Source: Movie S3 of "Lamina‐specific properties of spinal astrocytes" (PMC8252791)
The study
The authors compare astrocytes in laminae 1, 2 and 3 of the upper dorsal horn of adult mice, using staining, patch-clamp recording, dye coupling and calcium imaging in acute spinal cord slices.

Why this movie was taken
It is part of the calcium imaging, made to test how extracellular calcium contributes to calcium levels in astrocytes. Slices come from Aldh1l1-CreERT2 x Ai95 mice given tamoxifen, so that astrocytes express the calcium indicator GCaMP6f (brighter when calcium rises). The display is in false colour, apparently dark blue for low and green to yellow-white for high signal. Left panel, "control": normal recording solution. Right panel, "w/o calcium": nominally calcium-free solution, washed in for more than 5 min before filming. The panels appear to show the same field, recorded one after the other and played side by side. Single focal plane, room temperature, one frame every 2 s for 5 min; clock in min:s. Scale bar 10 µm. The lamina is not stated.

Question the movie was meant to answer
How does the astrocyte calcium signal compare between normal and nominally calcium-free solution?

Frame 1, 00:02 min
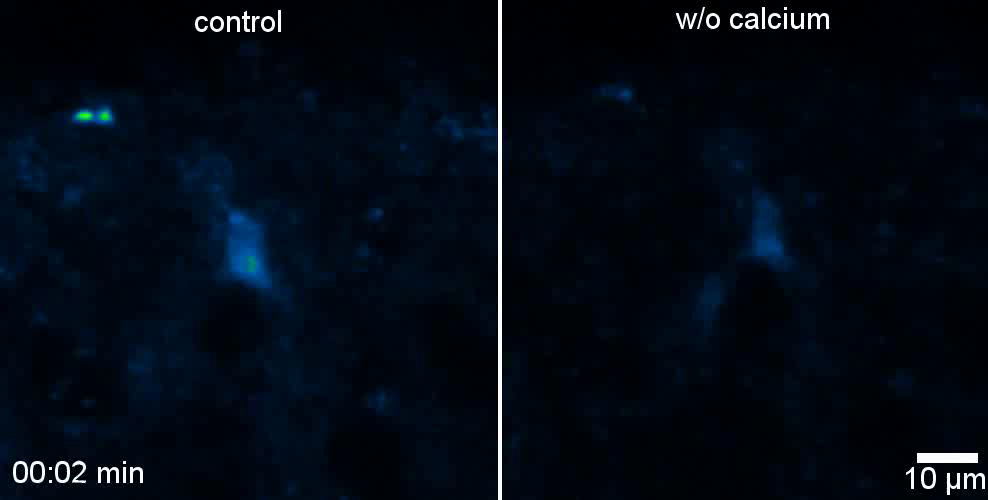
An astrocyte in the dorsal horn is resting with modest calcium in its soma, surrounded by fine processes from itself and its neighbours that fill the neuropil. GCaMP6f reports cytosolic calcium, and in control solution its signal is strongest in the angular cell body, with a small hotspot at one end, while the neuropil is dim and speckled. A round unlabelled gap beside the soma is probably a neuronal cell body, which the astrocyte borders.

In astrocytes generally, calcium rises when IP3 receptors release it from the endoplasmic reticulum, often after G-protein-coupled receptor activation, or when it enters through plasma membrane channels, which also helps refill the stores. Pumps and exchangers then clear it. Removing external calcium tests how much the resting level and any transients depend on entry.

Already the same soma is dimmer without calcium, and the paired spots away from it, intense in control and perhaps an active process, are barely visible. This fits a lower resting level after more than 5 min of washout, with less entry and possibly partly emptied stores. However, a process-like strip beside the gap is clearer without calcium, so a focus shift may contribute, as may bleaching between recordings. One frame cannot separate baseline from a passing transient.

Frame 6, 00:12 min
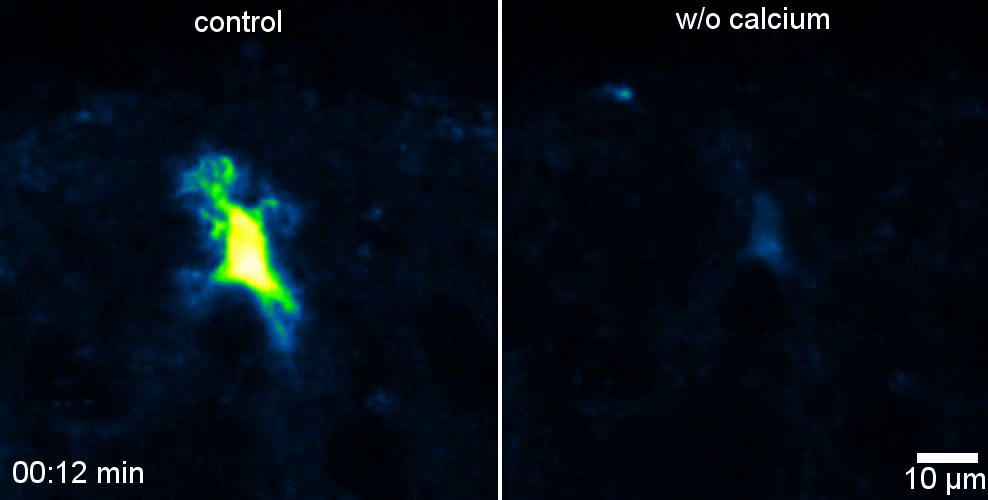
The control astrocyte fires a whole-cell calcium transient. Its soma stays near rest until 00:08, surges by 00:10, and by 00:12 the rise has spread about 10 µm outward into branches, including those hugging the round gap. This abrupt onset and soma-to-process spread suggest regenerative release from endoplasmic reticulum through IP3 receptors, with calcium promoting further release, though entry could have triggered or boosted it. Weak, shifting activity in the neuropil beyond the gap precedes the surge and peaks as a small hotspot at 00:10. It might be a process that helped start the event, but no connection is visible.

Without calcium, the soma stays flat and dim, although ten seconds is too short to show that such events are lost. The paired spots flicker in both solutions, so some local signalling probably survives nominal calcium removal. The strip I attributed partly to focus faded within 2 s, so it was more likely the tail of a local transient.

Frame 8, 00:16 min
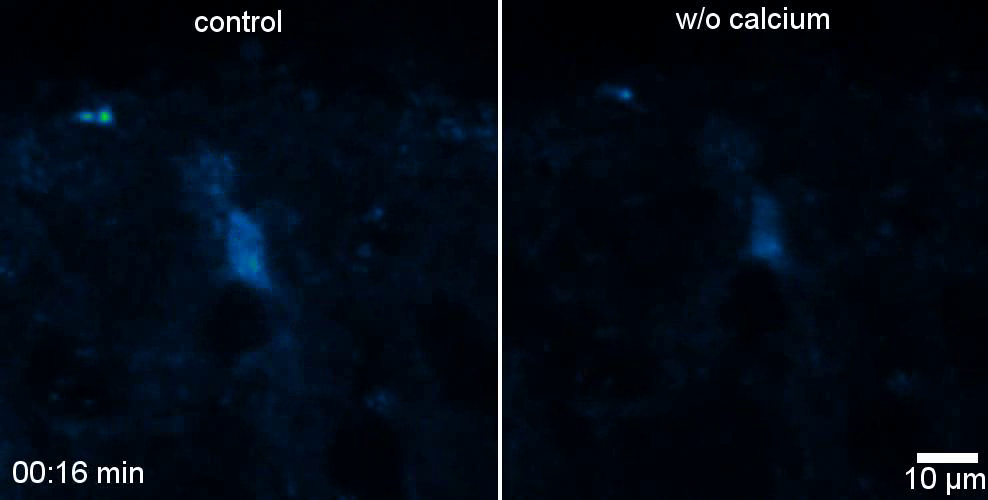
The control astrocyte ends its transient and clears its cytosolic calcium, so the whole event lasts only about 6 s. Its finer branches dim first: by 00:14 those beside the gap and around the soma have faded while the soma is still near its peak. The soma then drops almost to its resting level by 00:16, keeping its small hotspot at the end next to the gap. Thin branches have more membrane per volume, so pumps and exchangers probably empty them sooner. The steep somatic fall suggests that release shut off, perhaps because high calcium inhibits IP3 receptors, while SERCA pumps refilled the endoplasmic reticulum. Near-saturated display may hide an earlier somatic decline.

The paired spots in control brighten just as the soma falls, so they signal independently of it and may belong to another cell. Without calcium, the soma stays flat and the spots remain weakly active, which still says little about how often whole-cell events occur there.

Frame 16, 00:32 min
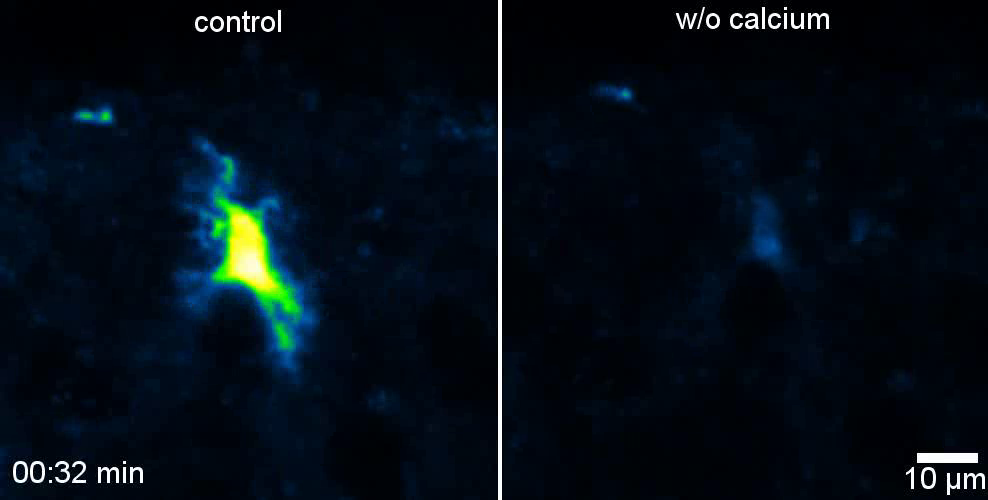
The control astrocyte fires a second whole-cell transient about 20 s after the first, so its stores can evidently support another large release within that time. Before it, separate local rises flare in the neuropil at opposite ends of the cell: past the soma's far end at 00:22, then beyond the gap at 00:24. Both have largely faded by 00:26 while the soma stays flat, so local signals can remain confined. At 00:28 calcium climbs in the soma's gap-facing pole while the opposite half is still at rest; by 00:30 the whole soma has surged, and by 00:32 the rise has travelled out along branches toward both earlier sites. The event therefore seems to start at the pole, probably where IP3 receptors are dense or most sensitive, and to become regenerative from there. The distal flares were probably in the astrocyte's own processes and may have primed it, but the delay leaves causation open.

Without calcium, the soma remains dim through 32 s; only faint local flickers appear. Two events against none suggests, but does not prove, that whole-cell firing needs external calcium, through triggering entry or store refilling.

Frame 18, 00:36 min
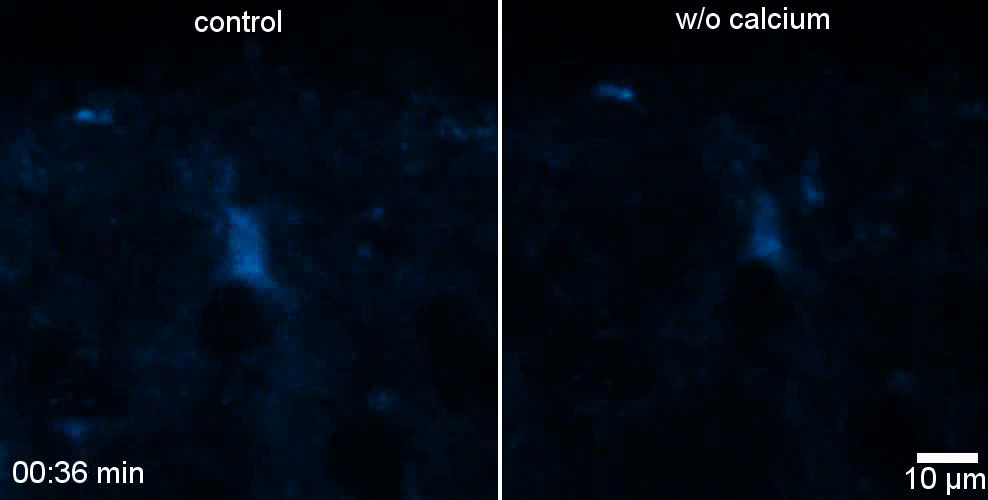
The control astrocyte shuts off its second whole-cell transient and again clears its gap-side branches first. Those branches have lost about half their rise by 00:34 while the soma is still near peak; the process past the soma's far end has barely fallen by then. The soma then collapses almost to rest by 00:36, with only faint signal left in the far-end branches. Thin calibre alone therefore does not set the order of clearance, and local release or pump density probably differs between branches. Both events lasted about 6 s, which suggests that the cell's own release and clearance machinery sets the duration, probably IP3 receptor inactivation plus SERCA uptake and extrusion. GCaMP6f's steep calcium dependence may exaggerate the final drop.

The paired spots in control dim alongside the soma this time, whereas they brightened during its first fall, so they follow no fixed relation to this cell.

Without calcium, a short process-like structure near the soma brightens at 00:36, while the soma changes little. This is probably a local rise, supplied by stores or residual calcium, with no whole-cell event yet.

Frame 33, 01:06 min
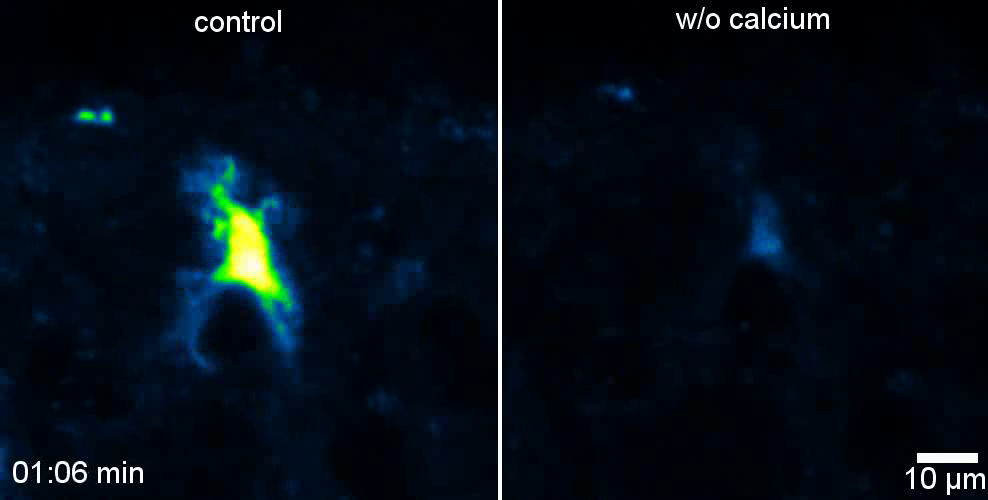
The control astrocyte fires a third whole-cell transient after several local rises that did not spread. A branched process beside the soma's far end lights up at 00:42 and the tip of the gap-side branch at 00:44; the gap-facing pole itself rises at 00:48 and is back to rest 2 s later; the stout branch beside the gap brightens at 00:54–00:56 and fades by 01:00. At 01:04 the soma surges, highest at the pole and lowest at the far half, and by 01:06 branches on both sides of the gap are filled. A local rise, even at the pole, is therefore not sufficient to fire the cell. Release probably goes global only when enough IP3 and sensitised receptors coincide. The roughly 34 s wait, against 20 s before, argues against a fixed pacemaker.

The paired spots in control stay bright from about 00:46 apart from a dip at 00:54, far outlasting the astrocyte's brief events, so they probably obey separate control.

Without calcium, the local process rise has gone by 00:42, but from about 01:02 the whole soma brightens slowly, reaching roughly a quarter above rest by 01:06, with no branch filling. Three whole-cell events against none still suggests that full firing needs external calcium, although the soma can produce a weak rise without it and recording order remains a confound.

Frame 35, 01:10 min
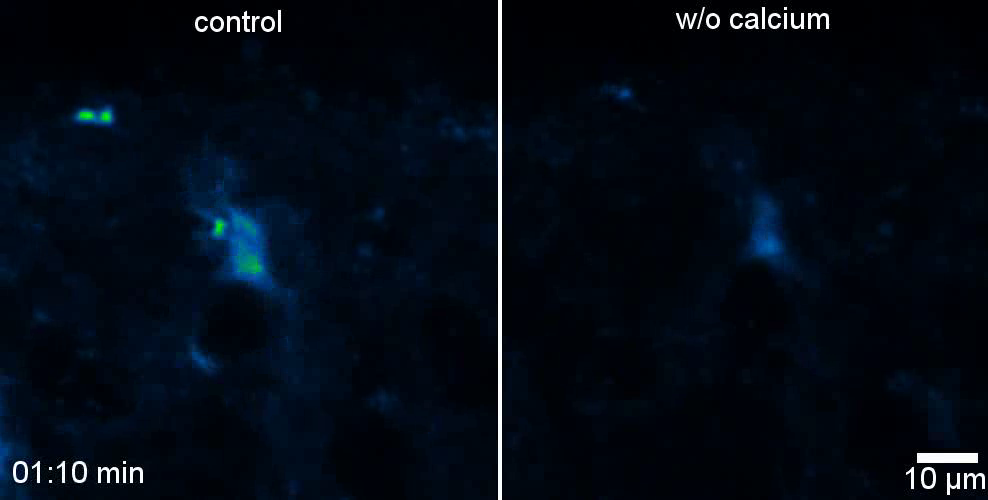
The control astrocyte ends its third whole-cell transient, but its branches do not all shut off together. At 01:08 the soma is still near peak and the branch on one side of the gap is already fading. On the other side, the rise has moved roughly 5 µm farther out while the stretch nearer the soma dims. Calcium therefore seems to travel outward as a brief pulse, probably carried by successive IP3 receptor release with inactivation and uptake close behind. This qualifies my earlier idea that thin branches simply empty first: arrival time matters too.

By 01:10 the soma has collapsed almost to rest, yet a small spot on its flank stays high, and a short arc beyond the gap is slightly brighter than at 01:08. These look like local compartments with their own release or slower clearance, although the spot could belong to a neighbouring process.

Without calcium, the slow somatic rise peaks at 01:08, roughly a third above rest across the whole cell body, and is already easing at 01:10. It is far weaker than the control surge and does not enter the branches, so it is probably a small store release that never becomes regenerative.

The paired spots stay bright in control through the fall, consistent with separate control.

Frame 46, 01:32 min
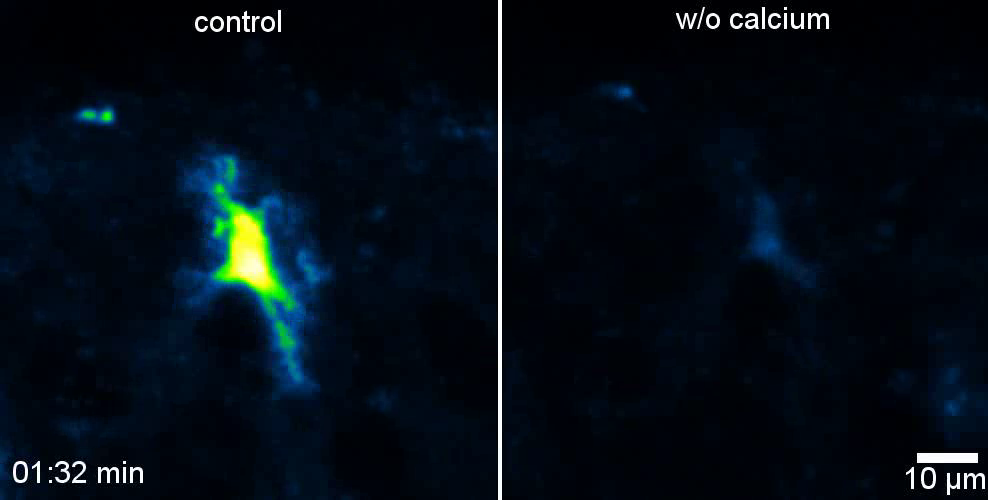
The control astrocyte fires a fourth whole-cell transient, roughly 26 s after the third, so its intervals remain irregular. Its cytosol has returned to rest by 01:14. The gap-facing pole rises by 01:18, and by 01:20 calcium has spread through much of the soma, high at the pole and intermediate in the far half, while the branches beside the gap stay dim; at 01:22 only a far-end branch spot joins, and all subside by 01:24. This is a half-strength event that recruits the cell body but not its gap-side arbor. The pole rises again at 01:28; by 01:30 the whole soma has surged and by 01:32 calcium reaches nearly 20 µm along one side of the gap. The pole probably holds a cluster of sensitive IP3 receptors whose release spreads to varying distances. It also stays somewhat brighter than the far half at rest, so a thicker cell body there may contribute to the resting hotspot.

The flank spot, gone by 01:14, relights as a short process continuous with the soma, so it probably belongs to this astrocyte.

Without calcium, the soma's slow rise fades back to rest by about 01:24. Then a short branch at its gap-facing pole and some distant neuropil brighten faintly by 01:32: four whole-cell events against none.

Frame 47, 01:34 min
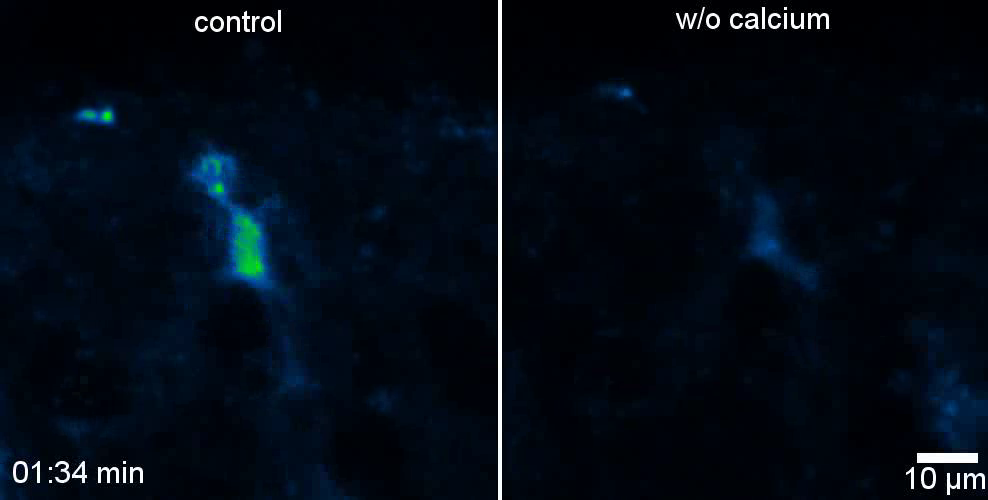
The control astrocyte is ending its fourth whole-cell transient, but its far-end arbor holds calcium longer than its other branches. Between 01:32 and 01:34 the soma falls from near saturation to an intermediate level, while the flank process and the branches beside the gap drop almost to rest. Past the far end, a small spot and a hooked tuft of fine process stay high, although the stalk joining them to the soma has dimmed. Diffusion from the soma therefore probably does not sustain them; local IP3-driven release or slower clearance is more likely. This again argues against thin branches always emptying first. The gap-side branch keeps a trace only near its tip, consistent with the outward pulse seen in the third event.

Without calcium, the soma stays at rest, but a short branch leaving its gap-facing pole is clearly raised, and the distant neuropil activity brightens and broadens to roughly 10 µm. The branch shows that this same astrocyte, and probably another cell farther off, can still produce local signals, supplied by stores and perhaps helped by residual external calcium.

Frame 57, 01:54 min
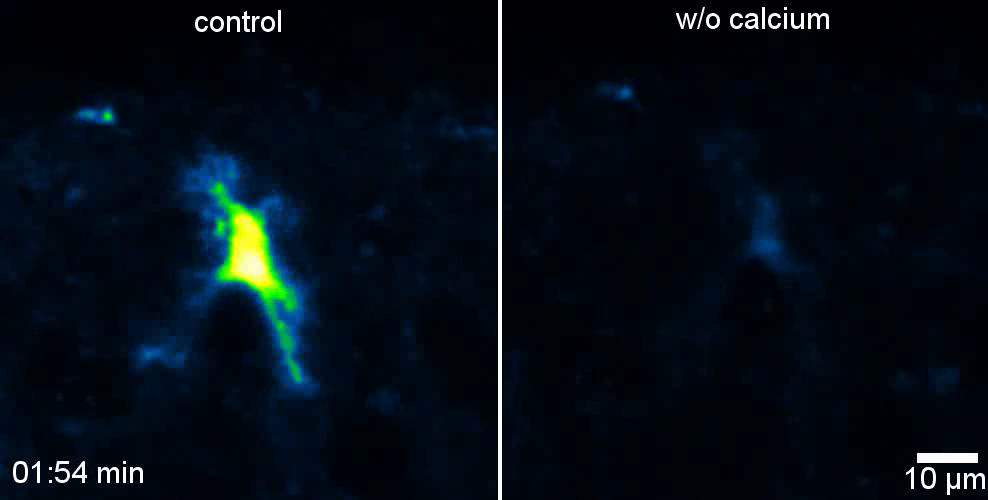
The control astrocyte fires a fifth whole-cell transient, about 22 s after the fourth, and its gap-facing pole leads again. At 01:50 calcium is high only in that pole, while the opposite half is still near rest. By 01:52 the whole soma is near saturation, and by 01:54 the rise reaches roughly 20 µm along one side of the gap. This supports the pole as an initiation zone, probably of sensitive IP3 receptors, whose release this time recruited the rest of the cell.

At 01:48 the tip of that gap-side branch rises weakly. An inward signal could have triggered the pole, but the branch between stays dim, so coincidence is possible. The far-end tuft, dim at 01:38, flares again at 01:40 with the soma at rest, favouring local release over slow clearance there.

Without calcium, the soma stays flat, the distant neuropil activity has subsided by 01:44, and the short branch at the soma's pole dims. Five whole-cell events against none.

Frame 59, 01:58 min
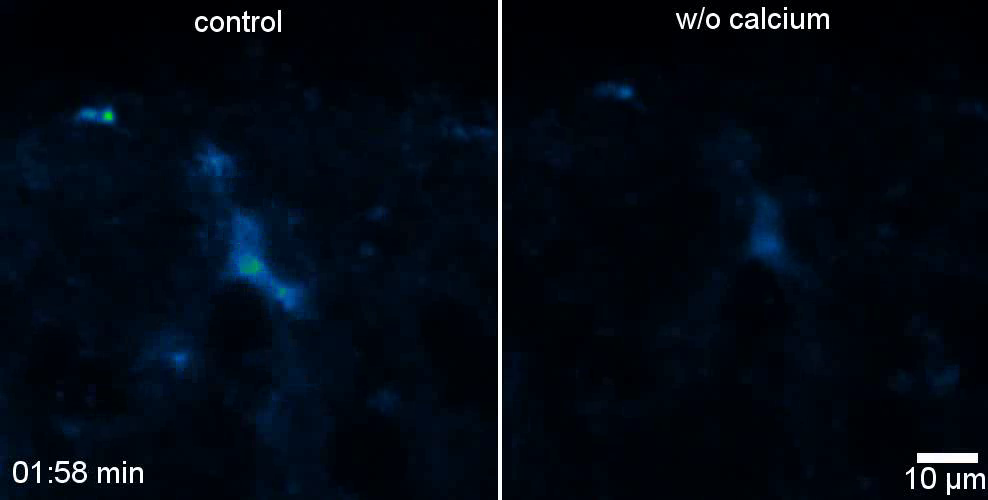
The control astrocyte shuts off its fifth whole-cell transient, while a site beyond the gap peaks late. At 01:56 the soma has fallen to an intermediate level and both its far-end stalk and its long gap-side branch have dimmed, yet a patch across the gap sharpens into a small hotspot, fading by 01:58. A faint strand ran toward it from the soma at 01:54, so this may be release arriving late in the astrocyte's own process. A neighbour's independent signal remains possible.

By 01:58 the soma is near rest except for its gap-facing pole. The gap-side branch stays raised near its base while its distal stretch empties, unlike the third event, where the inner stretch dimmed first. Each branch segment therefore probably follows its own balance of IP3-driven release and clearance. The far-end tuft again outlasts its stalk.

Without calcium, the soma and paired spots barely change, so some weak local signal persists without whole-cell firing.

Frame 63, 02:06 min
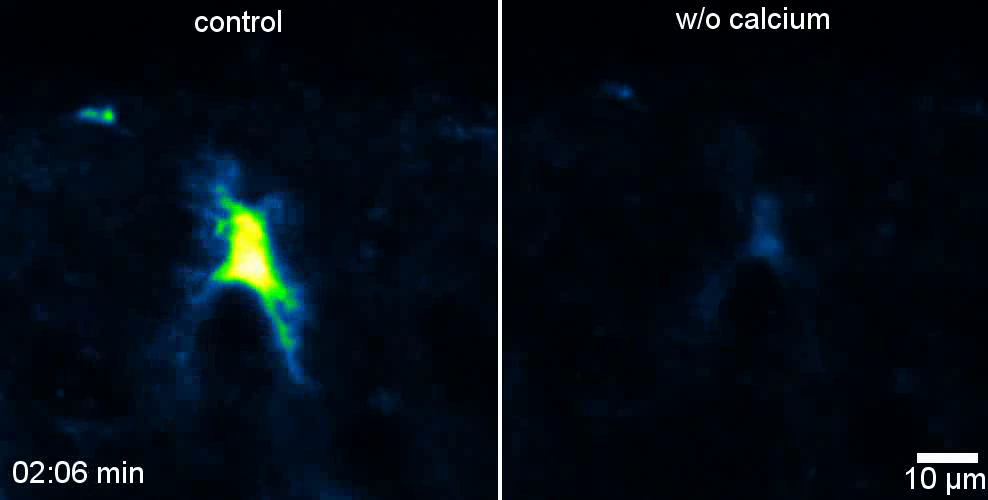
The control astrocyte fires a sixth whole-cell transient only about 10–12 s after the fifth, the shortest interval yet, so its release machinery recovers quickly. The gap-facing pole never fully settles: it strengthens by 02:00 and holds without spreading at 02:02, then the whole soma surges within 2 s. Lingering IP3 or calcium probably kept receptors there primed until release became regenerative.

Distal processes flare before the soma does. The hotspot beyond the gap reignites at 02:00, and the gap-side branch tip lights at 02:02, as it did before the fifth event. The hotspot's rise is therefore local release rather than merely a late arrival, as I had suggested. A strand linking it to the soma at 02:04 makes it more likely to be this astrocyte's own process. Both sites dim as the soma peaks, then calcium fills the gap-side branch outward by 02:06, nearly 20 µm.

Without calcium, the soma stays flat with only a faint rise beside the gap: six whole-cell events against none.

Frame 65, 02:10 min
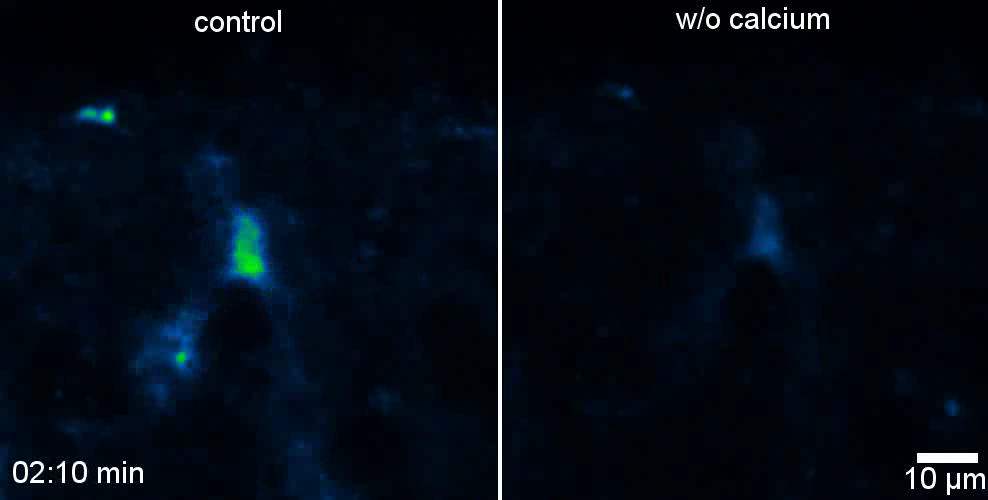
The control astrocyte shuts off its sixth whole-cell transient while calcium release moves into its periphery. At 02:08 the soma is still near peak, but the inner gap-side branch has dimmed as its tip brightens and spreads into a small terminal tuft. A streak about 30 µm from the soma lights too, although its link to this cell is uncertain. This repeats the third event's outward pulse, probably successive IP3-driven release with inactivation close behind. By 02:10 the branch has nearly emptied and the soma has fallen to an intermediate level, highest at its gap-facing pole.

Across the gap, the hotspot reignites at 02:08, and by 02:10 a surrounding patch has widened to over 10 µm while the soma falls. Local release through fine processes probably sustains it, and the site can fire again about 8 s after its pre-event flare. The whole-cell wave may have retriggered it.

Without calcium, the soma stays flat; one small, distant neuropil spot brightens at 02:10, so local signalling persists there.

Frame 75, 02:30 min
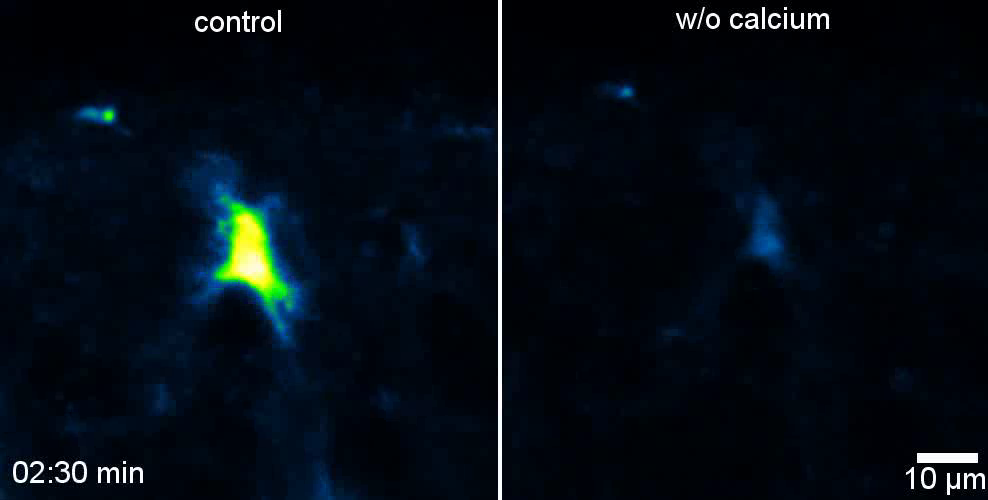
The control astrocyte fires a seventh whole-cell transient, roughly 26 s after the sixth, once several local releases have come and gone. The sixth does not simply decay: after falling at 02:10, calcium rises again at 02:12, strongest in the soma's gap-facing pole, and nears rest only by 02:16. Lingering IP3 probably reopened some receptors while the branches stayed unresponsive. I earlier took the 6 s duration as set by the cell; a partial second release can evidently prolong it to about 12 s.

The gap-side branch tip lights at 02:14, the hotspot across the gap refires by 02:18, and the flank process flares at 02:24. Each fades within a few seconds while the rest of the soma stays near rest, so these sites behave as separate release compartments. At 02:28 the pole is high while the far half is still at rest, and by 02:30 the whole soma has surged, which again fits the pole as the initiation zone.

Without calcium, the paired spots brighten clearly around 02:24, then fade, so local signals there can still be strong, probably supplied by stores. From about 02:22 the whole soma also brightens slowly, reaching roughly a third above rest by 02:28 and holding there, without filling its branches: seven whole-cell events against none.

